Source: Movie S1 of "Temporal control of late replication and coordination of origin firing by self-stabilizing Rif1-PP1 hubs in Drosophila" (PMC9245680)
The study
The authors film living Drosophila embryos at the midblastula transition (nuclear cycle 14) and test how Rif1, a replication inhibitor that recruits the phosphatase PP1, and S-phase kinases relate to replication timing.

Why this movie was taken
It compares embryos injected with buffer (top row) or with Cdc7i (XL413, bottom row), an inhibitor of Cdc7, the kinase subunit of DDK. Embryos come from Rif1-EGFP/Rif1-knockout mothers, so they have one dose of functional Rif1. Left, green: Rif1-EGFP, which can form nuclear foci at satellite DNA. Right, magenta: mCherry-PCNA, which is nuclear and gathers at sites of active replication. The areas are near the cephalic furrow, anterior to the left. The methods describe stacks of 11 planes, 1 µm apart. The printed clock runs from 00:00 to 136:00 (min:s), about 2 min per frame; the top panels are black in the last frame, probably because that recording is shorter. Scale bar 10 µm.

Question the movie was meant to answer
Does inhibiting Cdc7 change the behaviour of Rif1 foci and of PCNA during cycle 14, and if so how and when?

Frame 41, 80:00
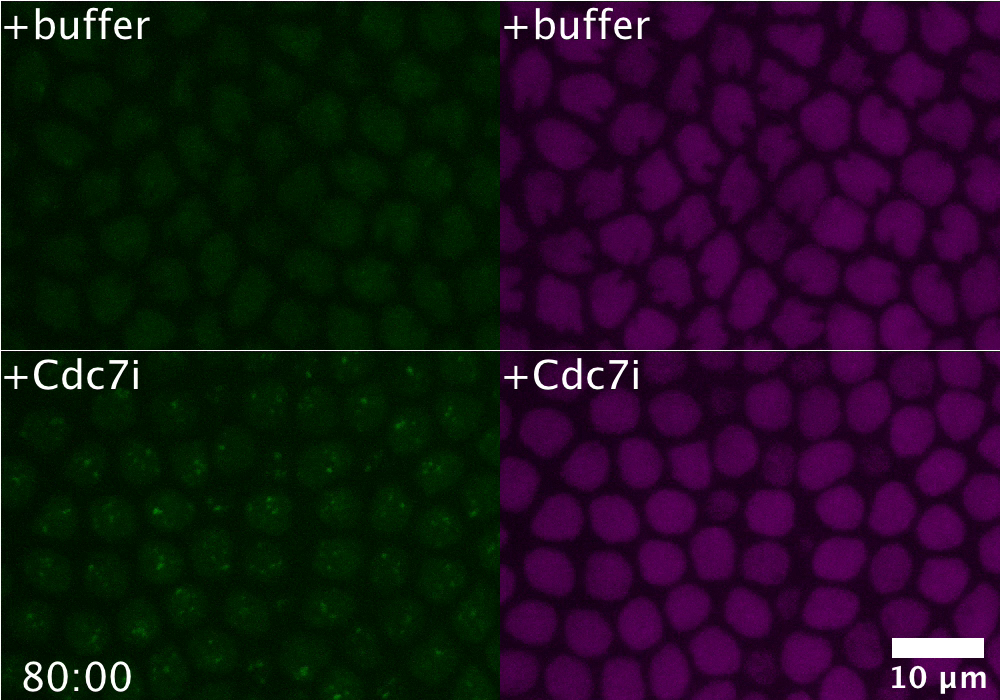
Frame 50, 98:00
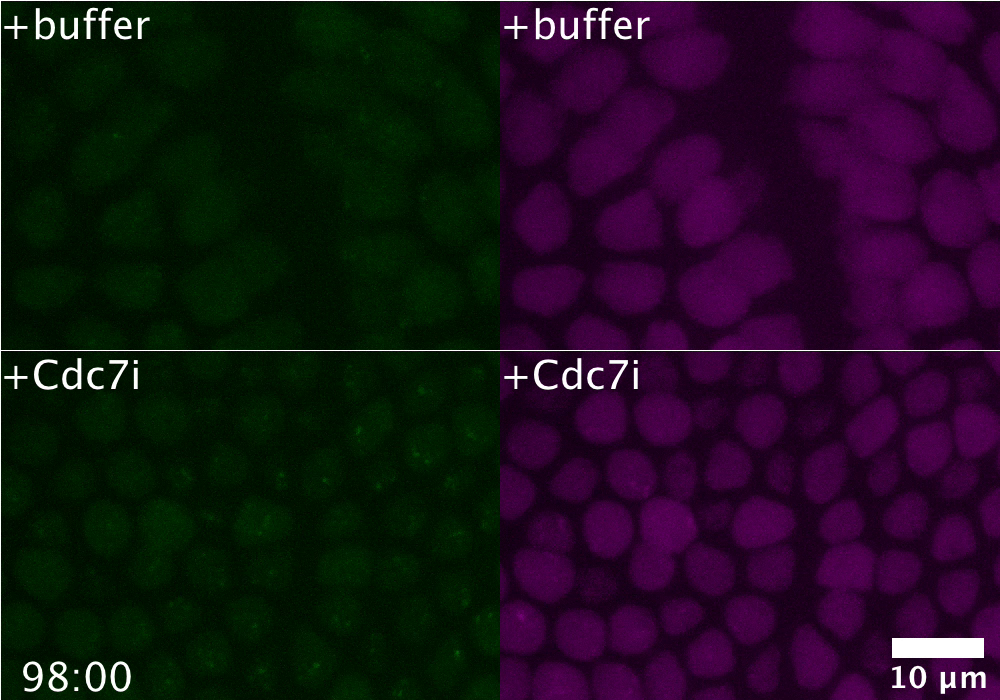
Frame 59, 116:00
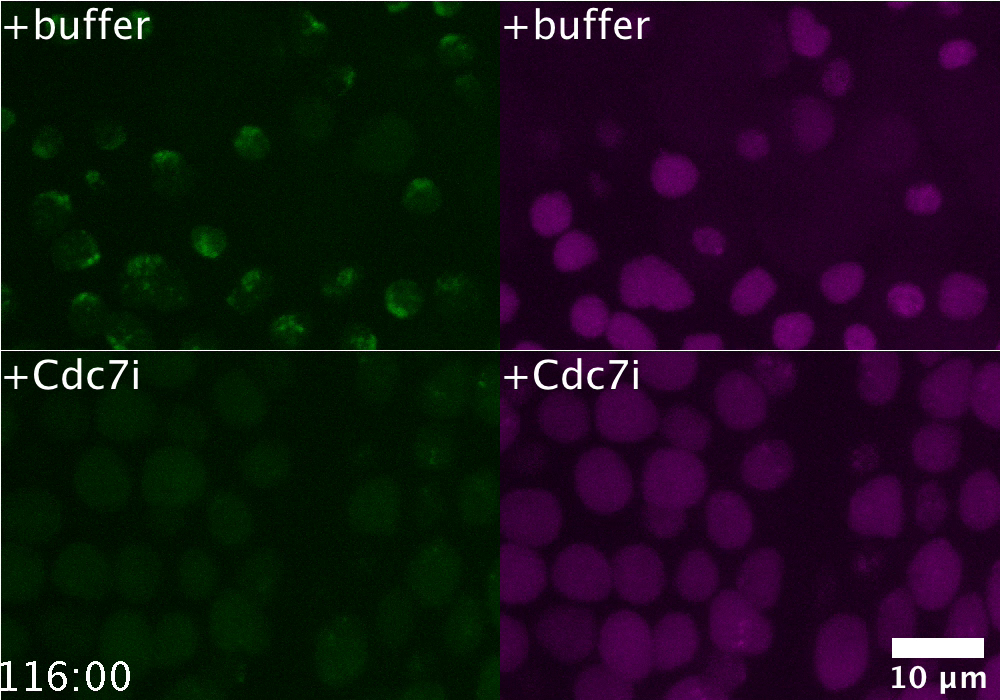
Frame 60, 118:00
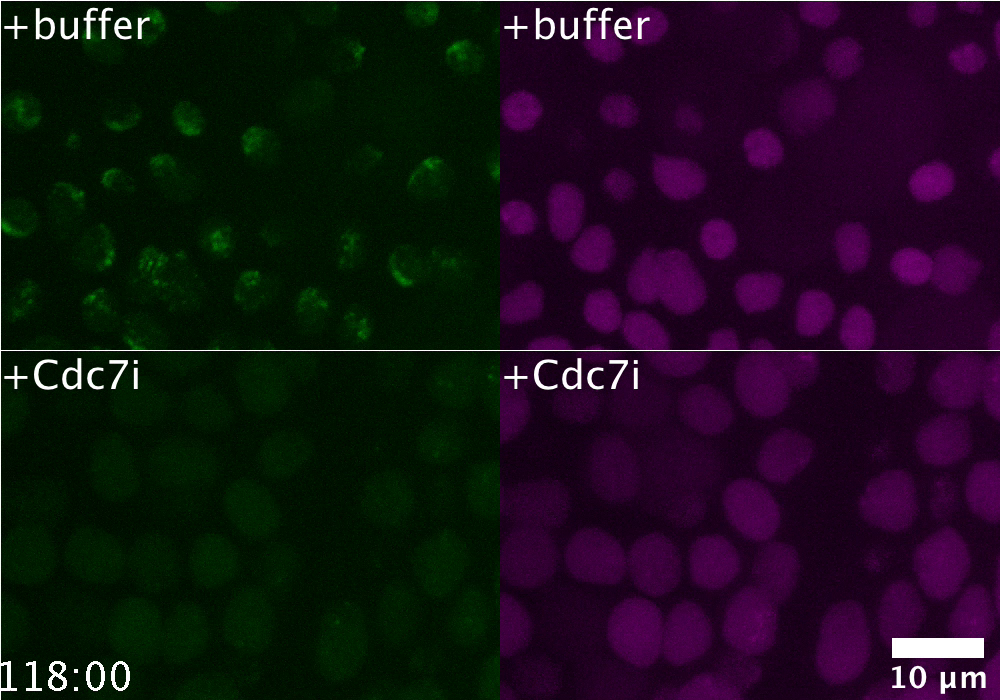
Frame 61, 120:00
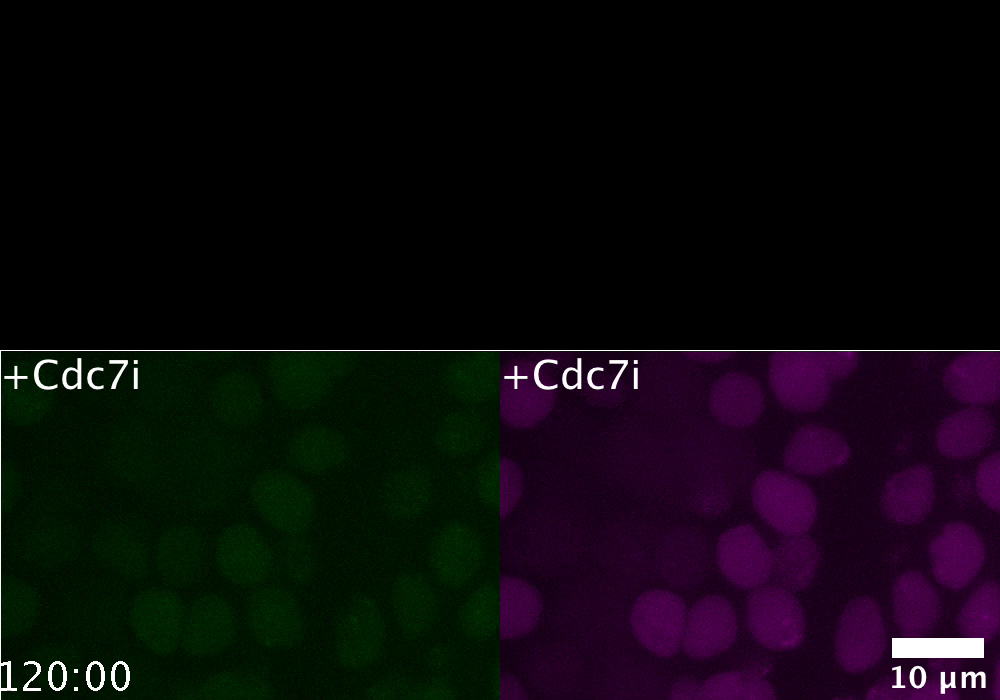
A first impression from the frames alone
The long Rif1 hold breaks shortly before mitosis, anterior first, where division later begins. With Cdc7 inhibited, Rif1 foci persist to about 88:00 and then fade, anterior first. PCNA foci flare there at about 100:00-108:00, and anterior nuclei open at 118:00-120:00. After more than an hour of slow change, release comes within about half an hour of division and shares its regional order. Other work shows String triggers cycle 14 mitoses regionally. I infer that rising Cdk1 activity, or whatever patterns it, might bypass the missing DDK and strip Rif1. In that case the delay would be set by the developmental clock rather than by slow residual DDK. Gradual drug loss or bleaching could give a similar late release, but neither predicts PCNA foci appearing in nuclei that have just lost Rif1.

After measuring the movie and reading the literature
Delayed replication finishes shortly before nuclei divide
In one fly embryo given a Cdc7 inhibitor, the replication brake Rif1 leaves its last DNA sites late and front-first, a burst of replication follows at those sites, and about 15 minutes later those nuclei enter division; the source paper already reports this and suggests the division trigger String/Cdc25 as the cause.

The tests that would decide the cause (string mutants, Cdk1 inhibition, a Cdk sensor) cannot be run here, and the nucleus-by-nucleus test that can be run is inconclusive. The observation stands; the mechanism is not shown.

Rif1 sits on satellite DNA and keeps it from replicating; DDK (Cdc7) normally helps remove it. With Cdc7 inhibited, Rif1 foci disappear front first: gone from the anterior quarter by about 102 min, from the posterior only by 114-120 (Spearman 0.60 over 45 nuclei, 14 of them censored). PCNA then flares in 20 of 22 anterior-half nuclei and 3 of 23 posterior ones that could be followed, against 0 of 45 earlier at the same threshold. The buffer embryo shows its normal early wave but no nuclei flaring in frames sampled from 38 to 98 min. The flares lie where Rif1 had been in 10-12 of 13 nuclei, depending on the interval. In all 16 nuclei followed to envelope opening, all anterior, the flare came first, by 15.8 +/- 2.0 min. Bleaching is not the cause.

Several measurements went against the reader's inference. The hold is not flat: foci fall from about 50 min. The flare-mitosis correlation of 0.81 falls to 0.46-0.48 once position is removed, p=0.07, and two-minute timing errors spread it from 0.11 to 0.67. Rif1-loss time does not detectably predict opening (rho 0.15 and 0.37). And the buffer embryo also releases Rif1 front first, at about 26-37 min (rho 0.32-0.56 across thresholds, 42 nuclei), when the paper regards Cdk1 as inactive. Shared order is therefore weak evidence for String.

Late Cdk1 remains the best explanation, at about 60%, mainly because forced Cdc25 strips Rif1 early in cycle 14 (PMC5963817). Residual DDK acting along a positional gradient, and a checkpoint linking late replication to mitosis, both remain open.

The finding is not new. The source paper describes this movie's two PCNA waves, late replication at former Rif1 sites, the string-like pattern, and a Cdc25/Cdk1 fail-safe; SI Fig. S5 annotates one nucleus with the same order and nearly the same times. What is left is counting across nuclei in one embryo, and a caution from the buffer embryo. The first reader reconstructed the authors' own suggestion.

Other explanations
1. Slow residual DDK or fading drug reaches a Rif1 threshold, front first. For: steady decline from about 50 min; front-first order in buffer too; source Fig. 3C shows a Rif1 gradient alone can grade release time. Against: faster loss from 84 to 96 min and the narrow lag to mitosis, though a shared position gradient could produce both. About 20% as sole cause; some contribution likely.
2. Reverse coupling: unfinished replication holds mitosis back and its completion releases mitosis. For: a fixed flare-to-mitosis lag; mitosis about 10 min later than in buffer (one embryo each, supplied frames and). Against: nuclei with unreleasable Rif1.15a entered a bridged mitosis 14. About 15% as the whole reason for the lag; it can coexist with the best explanation.
3. Bleaching, focus or movement: about 5%. Nuclear Rif1 background is steady (27 to 26 units, 84-114 min) while foci vanish; bright Rif1 returns after mitosis; PCNA foci appear. Movement does censor posterior nuclei.

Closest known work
Nearest: PMC9245680 (source; opened around key terms and from the Cdc7i results through the Discussion). Same movie, same sequence, same explanation. Left over: counts over many nuclei and the buffer comparison.
PMC5963817 (opened, passages on Cdc25, Cdc7, Rif1.15a): forced Cdc25 removes Rif1 early in cycle 14; Rif1.15a stays bound into mitosis 14; loss of Rif1 bypasses Cdc7. Differs: no Cdc7 inhibitor, Cdk1 forced.
PMC5357733 (not opened, abstract only): Rif1-PP1 reverses DDK action on MCM in Xenopus extract and human cells.
PMC6039720 (not opened, abstract only): replication restrains CDK1/PLK1 in human cells; bears on rival 2.

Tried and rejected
Bleaching as cause. Track ends as a proxy for mitosis: many tracks end by leaving the field, so opening was assigned by hand. Fixed-threshold buffer foci were contaminated by the panel divider; cropped and repeated. The scaled PCNA peak count in a check picks up noise and lobed nuclei in both rows; replaced by the per-nucleus measure with eroded nuclei, which found the early buffer wave as a positive control. A check stopped part-way; only its printed part is used. Rif1 traces of nuclei near the clock text are contaminated, a reason loss times are noisy. Literature searches found no separate paper with this result.

